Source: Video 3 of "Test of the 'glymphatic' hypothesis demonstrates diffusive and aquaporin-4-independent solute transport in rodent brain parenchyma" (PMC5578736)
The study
The authors test whether solutes move through the extracellular space of brain tissue by diffusion or by convective flow, using fluorescent tracers in mice and rats. One test uses two-photon photobleaching before and after the heartbeat and breathing are stopped.

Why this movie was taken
It is one of a series of four (baseline, then different times after cardiorespiratory arrest); this one is about 3 min after arrest. Arrest was induced in an anaesthetised mouse by intravenous succinylcholine followed by air embolism. 150 kDa FITC-dextran had been injected into the cortex and is imaged through a cranial window, 60–80 µm below the surface. Grey level reports dextran fluorescence (brighter = more tracer). A circular spot about 10 µm across is bleached by roughly 30%; the arrow marks the bleached region. Single panel; the methods give a field of 100 × 100 µm, presumably the full frame. Genotype, frame interval and exact timing are not stated for this movie, and no clock is printed.

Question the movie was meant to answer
How does dextran fluorescence in the bleached spot and the surrounding tissue behave at this time after arrest?

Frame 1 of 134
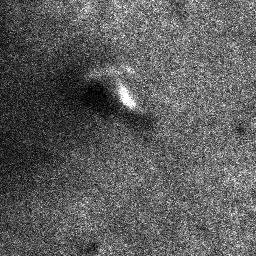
The tissue is superficial mouse cortex, where neurons, glia and their processes are separated by a continuous extracellular space. In healthy brain this space takes up about a fifth of tissue volume, in gaps only tens of nanometres wide. The 150 kDa dextran does not readily cross membranes, so its fluorescence mostly reports that space, blurred into a haze because single gaps are far below optical resolution.

Bleaching a small spot leaves a deficit that only unbleached dextran moving in from neighbouring gaps can fill. If arterial pulsation drove this movement, recovery should slow once the heart stops. If diffusion dominates, it should hold until the space itself changes. About 3 min after arrest, ATP is probably collapsing; in other ischaemia work, ion pump failure then depolarises cells, which swell and squeeze the extracellular space.

Here dextran still permeates most of the tissue, unevenly, with less signal on one side. The nearly black, elongated patch excludes tracer and is probably a vessel; the intense streak beside it may be dextran pooled along the vessel wall or taken up by a cell. No arrow or distinct bleached spot is evident, so this looks like the pre-bleach state. One frame cannot show whether swelling has begun.

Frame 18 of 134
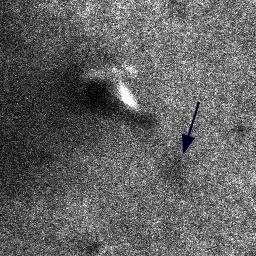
Unbleached dextran now has a deficit to refill. A faint, roughly round patch about 10 µm across has lost signal just beyond the arrow tip, where the tissue was uniform before. Bleaching destroyed the fluorescence of some tracer there; the dextran itself and the extracellular gaps should remain, and neighbouring tissue keeps its signal.

The patch is clearest when it first appears, then looks slightly shallower with a softer edge, suggesting that bleached and unbleached dextran have begun to exchange. Random thermal motion through the gaps can do this without a heartbeat. The patch shows no clear shift to one side, as a fast directional flow would produce, but noise and the short interval leave slow flow untested.

Before the bleach, the surrounding dextran and the probable vessel with its bright streak stayed essentially steady. The tissue therefore shows no obvious wave of swelling yet, though modest or gradual shrinkage of the extracellular space could go unseen.

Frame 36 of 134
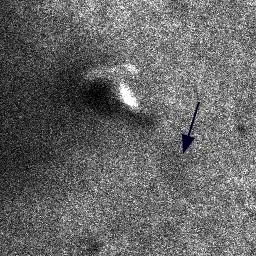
Unbleached dextran is refilling the bleached spot although the heart has stopped. Relative to nearby tissue the deficit beyond the arrow tip shrinks from about a third at its deepest to about 15% now, so roughly half has been exchanged. At the same frame numbers the baseline movie has also recovered about half, so exchange is not visibly slower without a pulse, if both were recorded at the same rate.

Recovery is fastest at first and the shadow stays in place to within about 1 µm, without a trailing edge. Diffusion would do this: random motion carries bleached molecules out and unbleached ones in from all sides, and net exchange slows as the difference flattens. A 150 kDa dextran is probably large enough, at well over 10 nm across, for narrow gaps to hinder it. Slow flow could still be hidden here.

The probable vessel and its bright streak hold steady, while dextran fluorescence in the tissue creeps up by about 5%. The beating-heart movie creeps up almost as much, so this is not yet a sign of ischaemia, and the extracellular space shows no overt collapse.

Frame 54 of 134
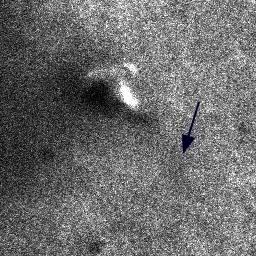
Dextran exchange has slowed and the bleached spot is now about 60% refilled. The deficit just beyond the arrow tip has shrunk only a little, to about 12%, because net diffusion falls as the difference in unbleached tracer flattens. Baseline and the movie taken just after arrest have also recovered about 60% at this frame number. The tissue therefore still lets this large molecule through as readily as before arrest, assuming equal frame rates, and a heartbeat is not needed for it.

The bright streak beside the probable vessel stays compact while the similar-sized bleached spot blurs away. Freely mobile dextran should spread too, so this tracer is probably confined along the vessel wall: just after arrest it formed a longer, thin curve following the vessel. Uptake by a perivascular macrophage remains possible.

Dextran fluorescence in the tissue climbs by about another 5%, roughly twice as much as in the other movies. That could be an early optical change or a slow shift in depth. Small tracer-excluding patches, perhaps cell bodies or capillaries, do not visibly enlarge, which does not rule out modest swelling.

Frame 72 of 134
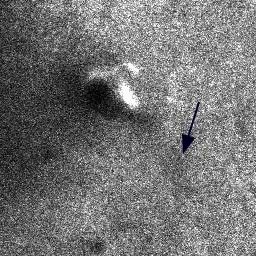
Dextran exchange still matches the undisturbed brain: the bleached spot is about two-thirds refilled, as it is at this frame number both at baseline and just after arrest. A deficit of about 11% remains beyond the arrow tip and changes little. Since baseline levels off in the same way, nothing here points to bleached dextran being held back by narrowed gaps.

The tissue itself is beginning to change. Dextran fluorescence has crept up throughout and is now about a fifth above its starting level, against 7 to 11% over the same frames in the other movies, so this exceeds flicker and the usual drift. Early cell swelling with less light scattering could do this, as could a shift in depth. Some movement is likely, because one small tracer-excluding patch on the brighter side loses about a third of its contrast while another stays dark. The tracer-free patch of the probable vessel looks slightly broader and the pale arc beside it thicker, which fits the same slow shift.

The streak widens slightly but stays compact, which still favours confined tracer.

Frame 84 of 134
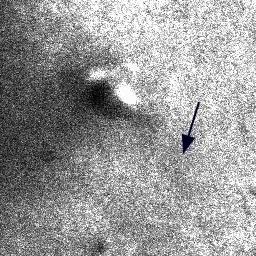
The cortex has probably entered the swelling phase of ischaemia. Dextran fluorescence, which had only crept upward, turns steeply up from about frame 75 and gains about a third by frame 84, well beyond flicker. The rise starts in the brighter tissue and reaches the dim side roughly 3 to 6 frames later, only one or two acquired images, because the file repeats each image three times.

In other ischaemia work, anoxic depolarisation draws salt and water into cells within minutes. In brain slices it travels at about 1.7 mm/min and makes tissue more transparent [PMC5736969], and would cross this field in three to four seconds. The lag here suggests such a front, but the dim side also rises more slowly, so a graded change is not excluded. Squeezing the gaps would not itself brighten a blurred volume, because trapped dextran becomes more concentrated but in less space. Swollen tissue may scatter less light, or may have moved brighter regions into focus. Movement is plausible, since the streak beside the probable vessel becomes rounder and the pale arc contracts toward a compact patch, while the tracer-free core starts to narrow.

The raw brightening in the bleached spot cannot count as refilling. Relative to its surroundings the shadow drops to about 5% almost at once, faster than the preceding recovery, so a tissue shift probably contributes.

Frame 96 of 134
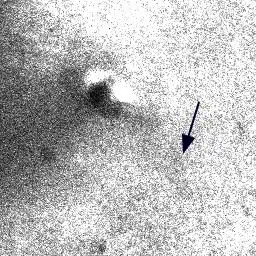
The ischaemic change is sustained, but it is now moving to the dim side. Dextran fluorescence in the bright tissue levels off, with a quarter to nearly half of its pixels at the display ceiling, while the dimmer tissue gains about 30 to 40% over the interval. In proportion the dim side is catching up, as expected if the same response reaches it later and develops more slowly. FITC dims in acid, so the acidosis expected in ischaemia should oppose this rise. Reduced scattering or a depth shift in swelling tissue remains plausible, but neither is proven.

The probable vessel is being hemmed in. Its tracer-free core narrows from about 10 to 8 µm across, as the bright patch on one side thickens into a cap and the streak broadens toward it. Vessel constriction with fluid entering the perivascular space is reported in early ischaemia [PMC11163777], but in spreading depression swollen astrocyte endfeet can instead help close that space [PMC6594042]. A focal shift would also look like this, and saturation alone enlarges bright patches. Smaller tracer-excluding patches stay in place, arguing against large sideways movement.

A shadow of about 5% persists near the bleached spot, close to the tissue's own unevenness.

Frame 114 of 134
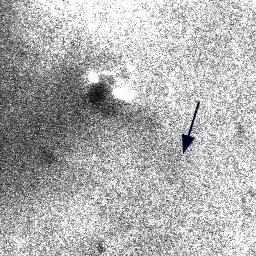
The cortex has passed the peak of its optical response to ischaemia. Dextran fluorescence peaks at about frame 99, then falls by about a tenth in much of the brighter tissue, while the dimmest tissue still edges up. Tissue that brightened first also dims first, so uniform dimming cannot explain the change; a response running later on the dim side can. In brain slices, swelling first lets more light through, then beading dendrites scatter it again [PMC8536653]; that sequence could fit here, as could acid dimming FITC unevenly or continued movement through focus. Bulk loss of dextran is less likely, because it diffuses slowly over such distances.

Beside the probable vessel, the bright cap shrinks to a compact spot with a thin arc, and the streak narrows. Saturation or focus therefore explains at least part of their earlier spread, weakening the case for progressive perivascular filling. The tracer-free core settles at about 7 µm across, roughly half its original area, and becomes rounder rather than reopening. Constriction remains possible, as does a lasting depth shift.

Vague dimness beyond the arrow tip blends into uneven tissue and can no longer report refilling reliably.

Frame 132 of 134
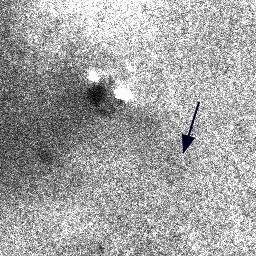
The ischaemic cortex continues its slow decline after the optical peak, with no second surge. Dextran fluorescence slips by a further 5 to 9% over most of the tissue; the dimmest side rises slightly further, then turns down too, ending about where it began the interval. The loss is now closer to proportional than before, so acid-quenched FITC or renewed scattering by injured dendrites could each contribute. The tissue nevertheless remains about three-quarters brighter than at the start.

The tissue may still be shifting slightly through focus. Two small tracer-excluding patches in the brighter tissue lose a little more contrast, while one on the dim side stays equally dark, which uniform dimming would not explain. Beside the probable vessel, the thin arc breaks up and the streak shrinks a little, but the tracer-free core does not reopen.

The bleached spot ends about 5% darker than its surroundings, no different within error from the end of the baseline movie. The early part of the movie shows dextran exchange proceeding without a heartbeat at about the baseline pace; the later optical changes prevent judging whether it then slowed.

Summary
Mouse cortex carries solutes through narrow, fluid-filled gaps between its cells. Dextran fluorescence reports these gaps, blurred together, and bleaching makes a deficit that only exchange with neighbouring tracer can refill. Times are frame numbers because the frame interval is unknown, and each acquired image is shown three times; arrest was about 3 min earlier.

The dextran is uneven but permeates most of the tissue at frame 1. At frame 15 a round deficit of about a third appears. It refills roughly in place, about half by frame 36 and two-thirds by frame 72, as diffusion would produce.

The ischaemic tissue meanwhile changes optically. Fluorescence creeps up by about a fifth by frame 72, more than in the other movies. It climbs steeply from about frame 75, first in the brighter tissue and slightly later on the dim side, peaks near frame 99 at about twice its starting level, and declines in part to frame 132. The probable vessel's tracer-free core loses about half its area between frames 78 and 108 and does not reopen. Cell swelling probably drives this phase, through altered scattering, tissue movement or both, but neither swelling nor the extracellular space was measured.

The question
In the bleached spot, dextran fluorescence recovers without a heartbeat at about the baseline pace. By frames 66–75 the spot is 65% refilled, against 67% at baseline and 67% just after arrest, assuming equal frame intervals. This fits diffusion and argues against a need for ongoing pulsation, but does not exclude slow flow. In the movie taken about 4 min after arrest, only about a fifth of the deficit refills by then, so exchange later becomes much slower.

In the surrounding tissue, fluorescence rises slowly to frame 72, sharply from about frame 75 to 96, then partly falls, staying about three-quarters above its starting level. Because the surroundings change and partly saturate, late brightening in the spot cannot be read as recovery.

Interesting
1. The brightening is abrupt, reaches the dim side one or two acquired images late, then partly reverses, first where it began (frames 75–132). It could mark the passage of anoxic depolarisation, with swelling cells scattering less light before dendrites bead. I am confident of the rise and its order, but unsure of its cause. Recording the DC potential with a pH-insensitive tracer, faster imaging over a wider field and repeated z-stacks would separate a travelling depolarisation, acid quenching and focal shift.

2. The probable vessel's core shrinks from about 11 to 7 µm across while bright tracer beside it first expands, then contracts (frames 78–132). The next movie begins with a similarly small core and broken bright patches, so the change lasts. Constriction with perivascular fluid entry is possible; a lasting focal shift is at least as likely. Confidence in the cause is low. Labelling plasma and vessel wall in a second channel, in z-stacks below saturation, would test it.

3. The optical surge falls between near-normal exchange here and very slow exchange in the next movie. In other work, cardiac arrest eventually halves the extracellular volume of mouse cortex, from about 20 to 10%, and makes its paths more tortuous [PMC3702576]. The surge may therefore mark when the gaps close to a large dextran. Confidence is moderate that exchange slows after frame 75, but low that the surge marks the moment. Repeated bleaching before, during and after the surge, with a large and a small dextran, would test it.

